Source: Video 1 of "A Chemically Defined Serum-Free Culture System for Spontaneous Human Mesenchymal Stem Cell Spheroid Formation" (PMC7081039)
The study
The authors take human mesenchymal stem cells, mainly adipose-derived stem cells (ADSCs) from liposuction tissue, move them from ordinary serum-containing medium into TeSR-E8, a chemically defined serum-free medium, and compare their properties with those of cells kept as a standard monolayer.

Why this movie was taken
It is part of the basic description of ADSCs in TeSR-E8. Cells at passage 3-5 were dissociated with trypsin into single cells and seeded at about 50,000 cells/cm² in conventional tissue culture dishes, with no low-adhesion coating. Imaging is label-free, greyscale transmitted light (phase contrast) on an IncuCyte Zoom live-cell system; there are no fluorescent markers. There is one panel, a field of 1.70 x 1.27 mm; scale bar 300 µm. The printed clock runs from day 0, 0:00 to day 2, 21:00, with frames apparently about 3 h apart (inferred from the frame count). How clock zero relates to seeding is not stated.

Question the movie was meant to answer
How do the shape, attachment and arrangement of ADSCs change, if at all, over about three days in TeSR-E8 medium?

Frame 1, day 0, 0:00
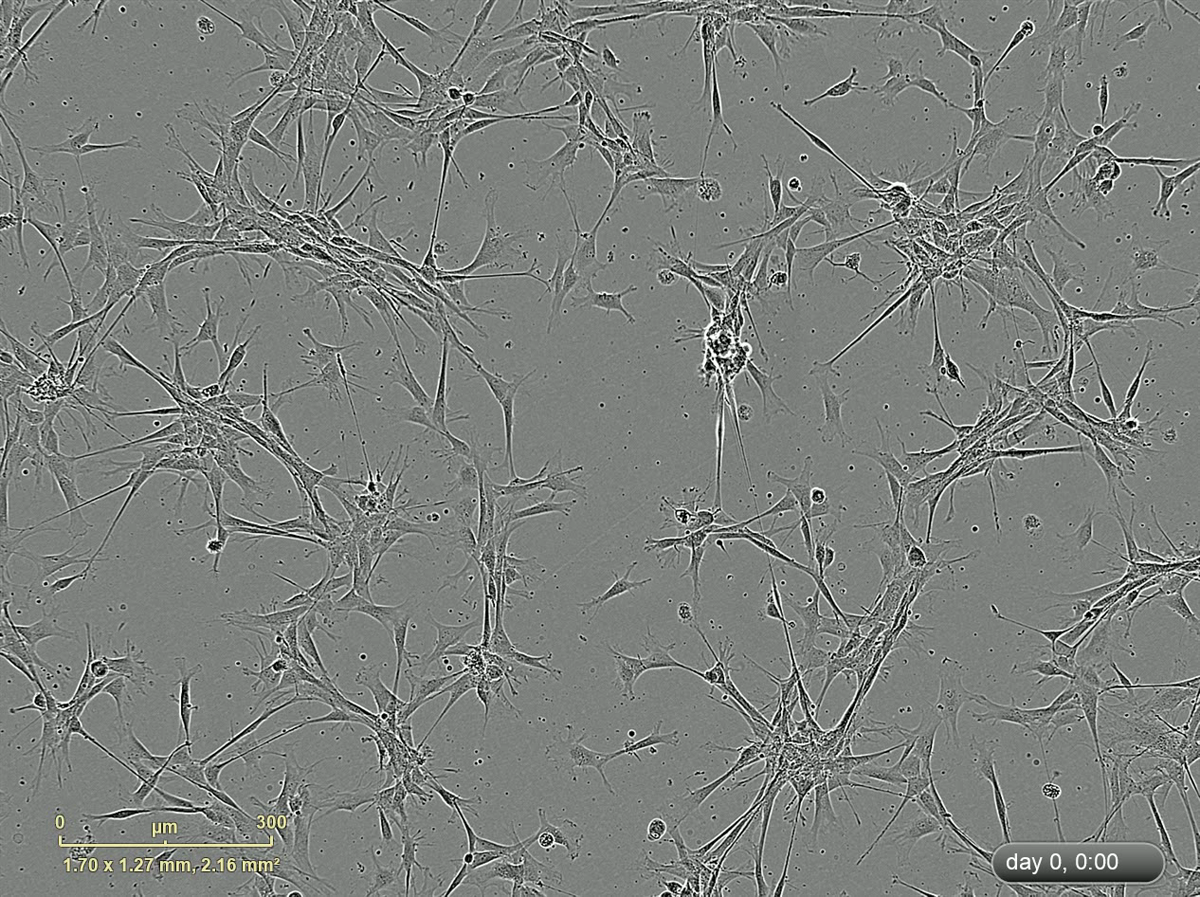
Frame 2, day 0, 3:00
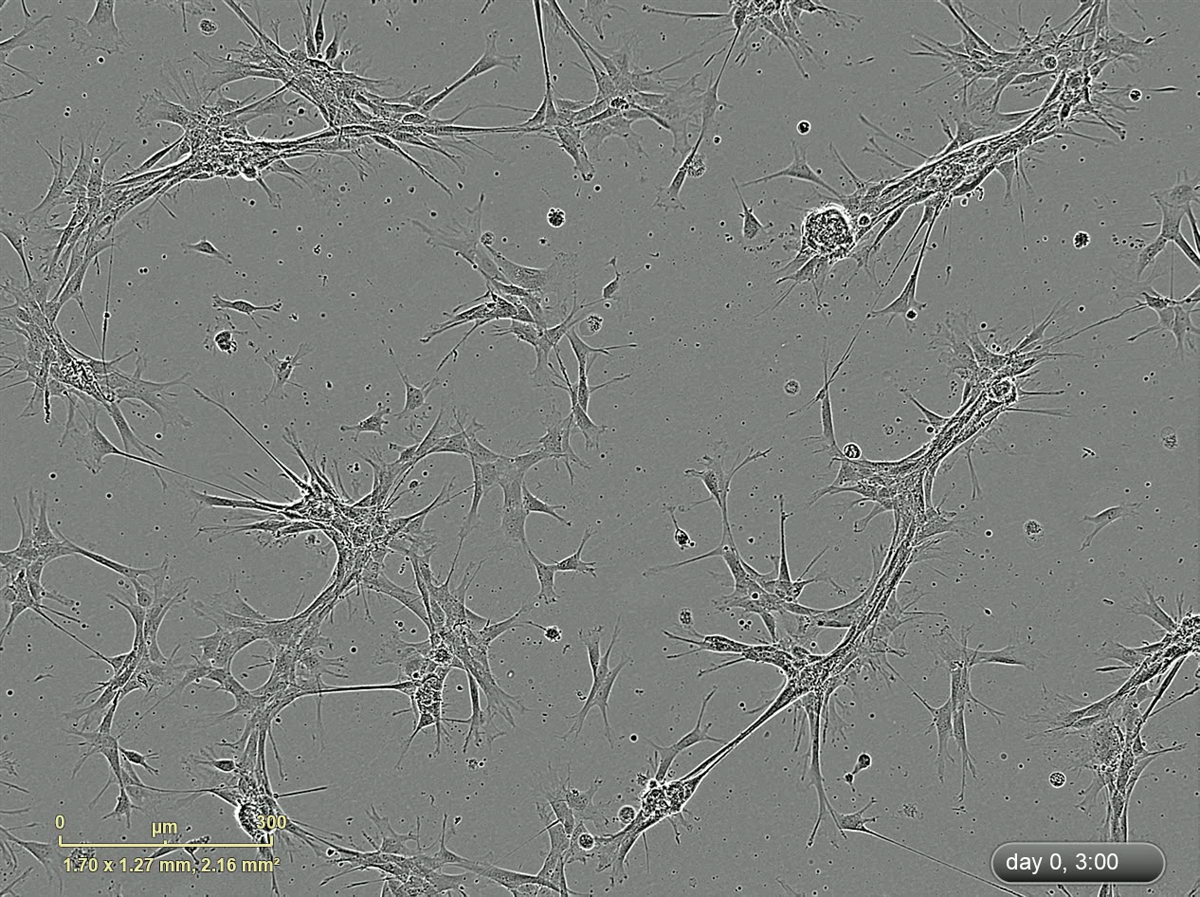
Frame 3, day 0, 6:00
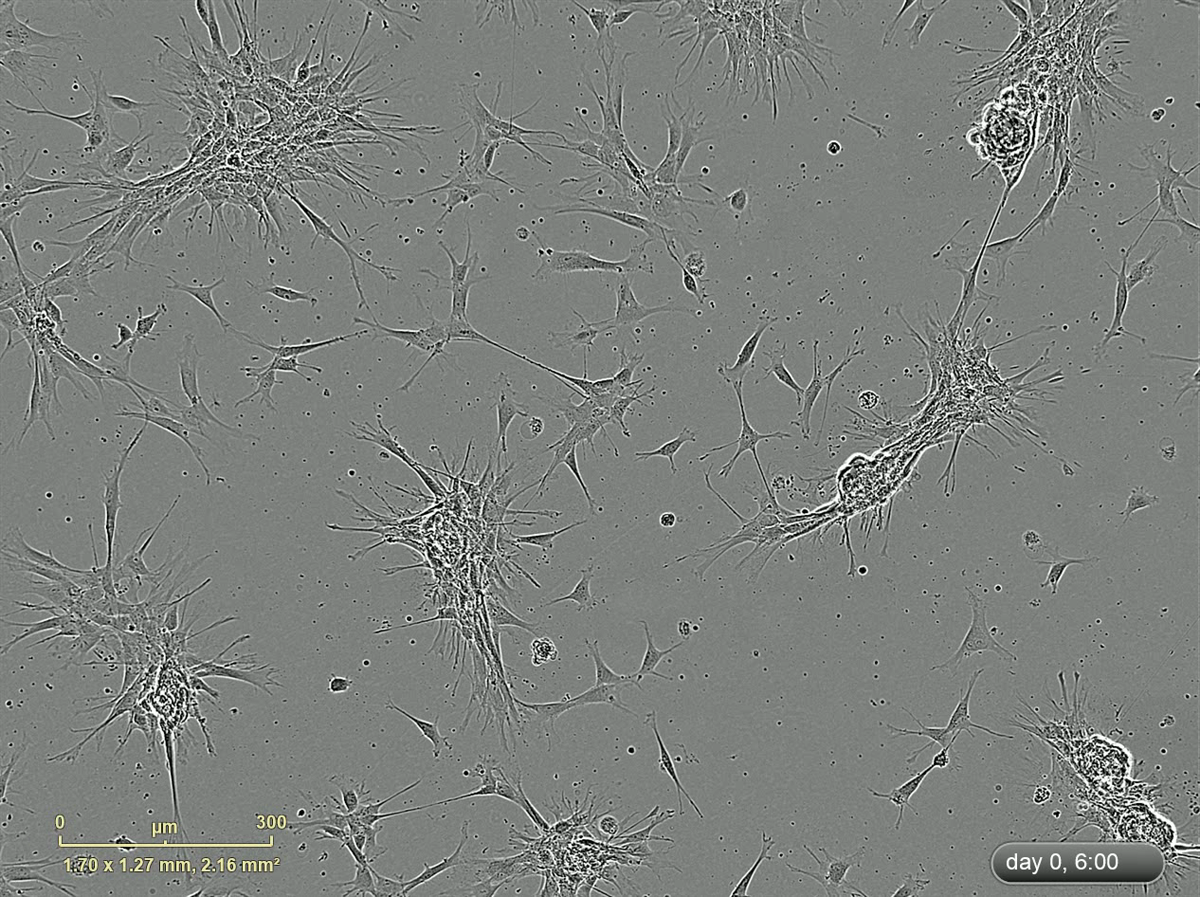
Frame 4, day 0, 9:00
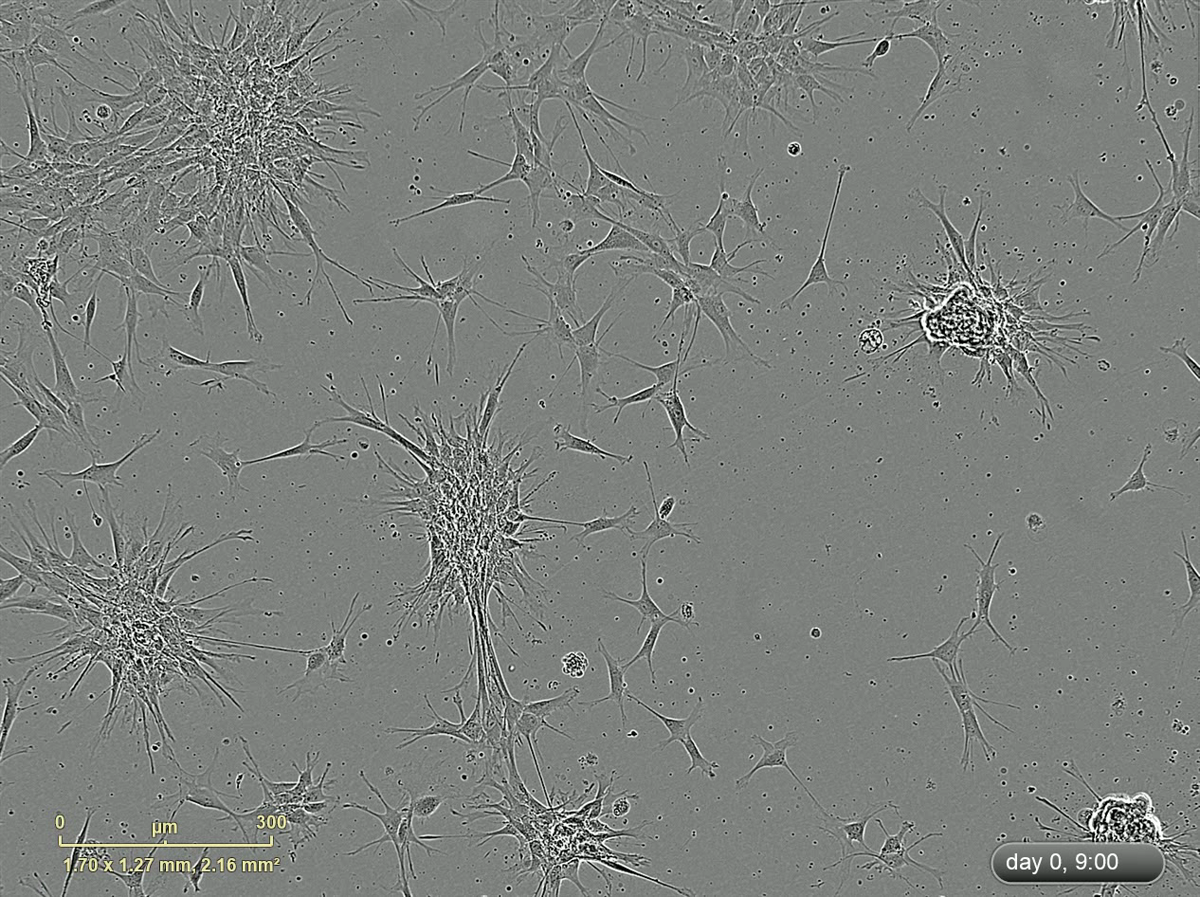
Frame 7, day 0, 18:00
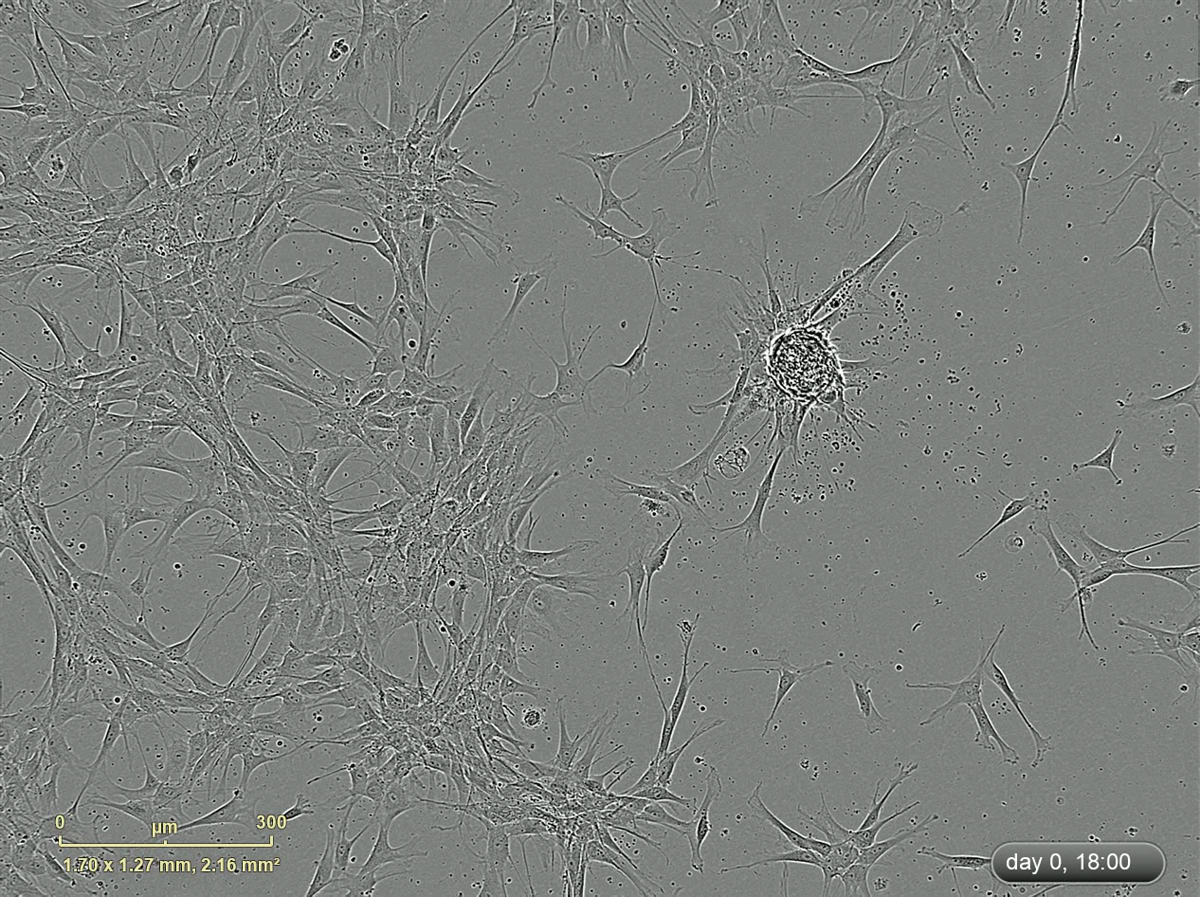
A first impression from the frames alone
Tissue-scale contract, re-spread, contract cycle in unchanged two-dimensional culture. Seen: cords condense into stars and mounds (frames 1-4), left-hand stars re-spread and merge into a broad meshwork (about frames 5-12), then the meshwork tears into stars and domes (13-24). A simple loss of adhesion in medium lacking serum attachment proteins would predict one-way retraction. Inference: secreted matrix may raise grip until crowding or accumulated tension overcomes it, giving a slow relaxation cycle. Cells moving in, or handling and medium exchange, could also produce the middle phase.

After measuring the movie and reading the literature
Stem-cell clumps flatten again before finally balling up
In the one dish field filmed, all three star-shaped clumps of human fat stem cells that could be followed spread back out into a sheet for about a day before the sheet gathered again into balls.

Limits first: there is one movie of one field, with no feeding log, cell counts or replicate, so the cause cannot be tested.

Adipose-derived stem cells in the serum-free medium TeSR-E8 are said to attach, form a net, retract and ball up. The movie shows an extra step. Cords gather into star-shaped clumps; over the next day the left-hand stars flatten and join into a broad mesh; the mesh then tears and gathers into domes.

Measurements agree. Covered area goes from 0.53 to 0.36, up to 0.68 and down to 0.25, and 11 of 12 tiles show the three phases. Three of three left stars lose core contrast in place, for example 79 to 48 in the lower-left one, which also nearly doubles its footprint before touching another. Background is steady and the same objects can be followed by eye. The first reader's observation therefore holds.

The rise is staggered: across 18 tiles, half-rise time follows horizontal position (r 0.81) and not vertical position (0.05), roughly 50 um/h, although the last two columns are out of order and some tiles rise early. One dome followed from frame 4 never flattened. That does not make rounding a point of no return, because the lower-left star had an equally bright rounded core in frames 2-3 and still flattened. Three late domes stayed domed, but for at most 21 h of viewing. Round, often paired cells, probably mitoses, appear in a burst at clock 24 h; the automatic counts are approximate.

Cause remains open. A field-wide rise in grip after a medium change fits the stagger poorly, but a trigger combined with cells arriving from the left could produce it, and the division burst would suit an early growth stimulus. Inflow probably helps but does not account for flattening in place. The matrix-and-tension cycle cannot be tested in label-free images. I put about 0.5 on untriggered relaxation with spread and inflow.

The paper does not report a re-spread phase: its text and Figure 1a give a one-way course, and Figure 3b shows spreading only after serum is returned. The nearest published statement found is that some spontaneous mouse bone-cell spheroids reattached and lost their shape. Re-spreading is a known kind of event; the sequence in human cells on ordinary plastic is the new part. Replicate wells with logged feeding and nuclear labels would decide it.

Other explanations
1. Medium exchange or other handling early in the clock. For: re-spread starts at about 6-9 h and the division-like burst comes at 24 h, compatible with a growth stimulus near clock 0-6 h (inference); spheroids re-adhere and spread when serum medium is returned (Fig 3b); no feeding schedule for the spheroid culture in the passages read. Against: half-rise staggered by over 20 h across the field, though cells added from the left after a global trigger could also give this. The dome's failure to flatten is weak evidence (n = 1). About 0.28.
2. Inflow of cells alone. For: left-to-right order. Against: 3 of 3 stars lose core contrast in place and the lower-left one enlarges before merging. Alone about 0.1; as a contributor likely.
3. First reader's matrix-then-tension cycle. Matches the order of events; no measurement of matrix, grip or tension is possible here, and one and a half cycles is not an oscillation. About 0.1.
4. Imaging artefact. Against: same objects recognised through fr 2-7, stable background, small measurable jitter. Below 0.03.

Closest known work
Nearest: PMC6525826 (opened by keyword passages). Mouse bone-derived cells on a low-adhesion plate: some spontaneous spheroids reattached and lost their spheroid morphology. Same: spontaneous aggregates returning to a flat state. Different: mouse cells, special plate, serum, whole spheroids. Left as new: human ADSCs on ordinary plastic in defined medium, a staggered re-spread of stars into a sheet, and a second contraction.
PMC6815607 (opened by keyword passages): human umbilical MSCs in serum-free medium, small loose spheroids day 1-3 coalescing day 3-6, filmed 72 h. Same: self-formed spheroids in ordinary dishes. Different: cells lightly attached and round; one-way course; re-spreading only on return to serum.
PMC7081039 (source): see above.
Keyword search only, nothing found on reversal in unchanged medium: PMC10091738, PMC10074860, PMC6591807. PMC11942067 (spreading of endometrial MSC spheroids): not opened.

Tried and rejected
A rule that rounded clumps never flatten: 1 of 1 dome followed from fr 4 agreed, but the rounded core of the lower-left star in fr 2-3 flattened, so the rule was dropped. A field-wide simultaneous switch: not supported by tile timing, with several tiles out of order. First low-threshold mask picked up debris; stricter masks gave the same three phases. Dark-spot and LoG counters failed on frame 9; a retuned one found it, counts approximate. Whole-frame phase correlation gave impossible shifts and was replaced by patch matching. Central-star area was set aside because it merges with a neighbour.

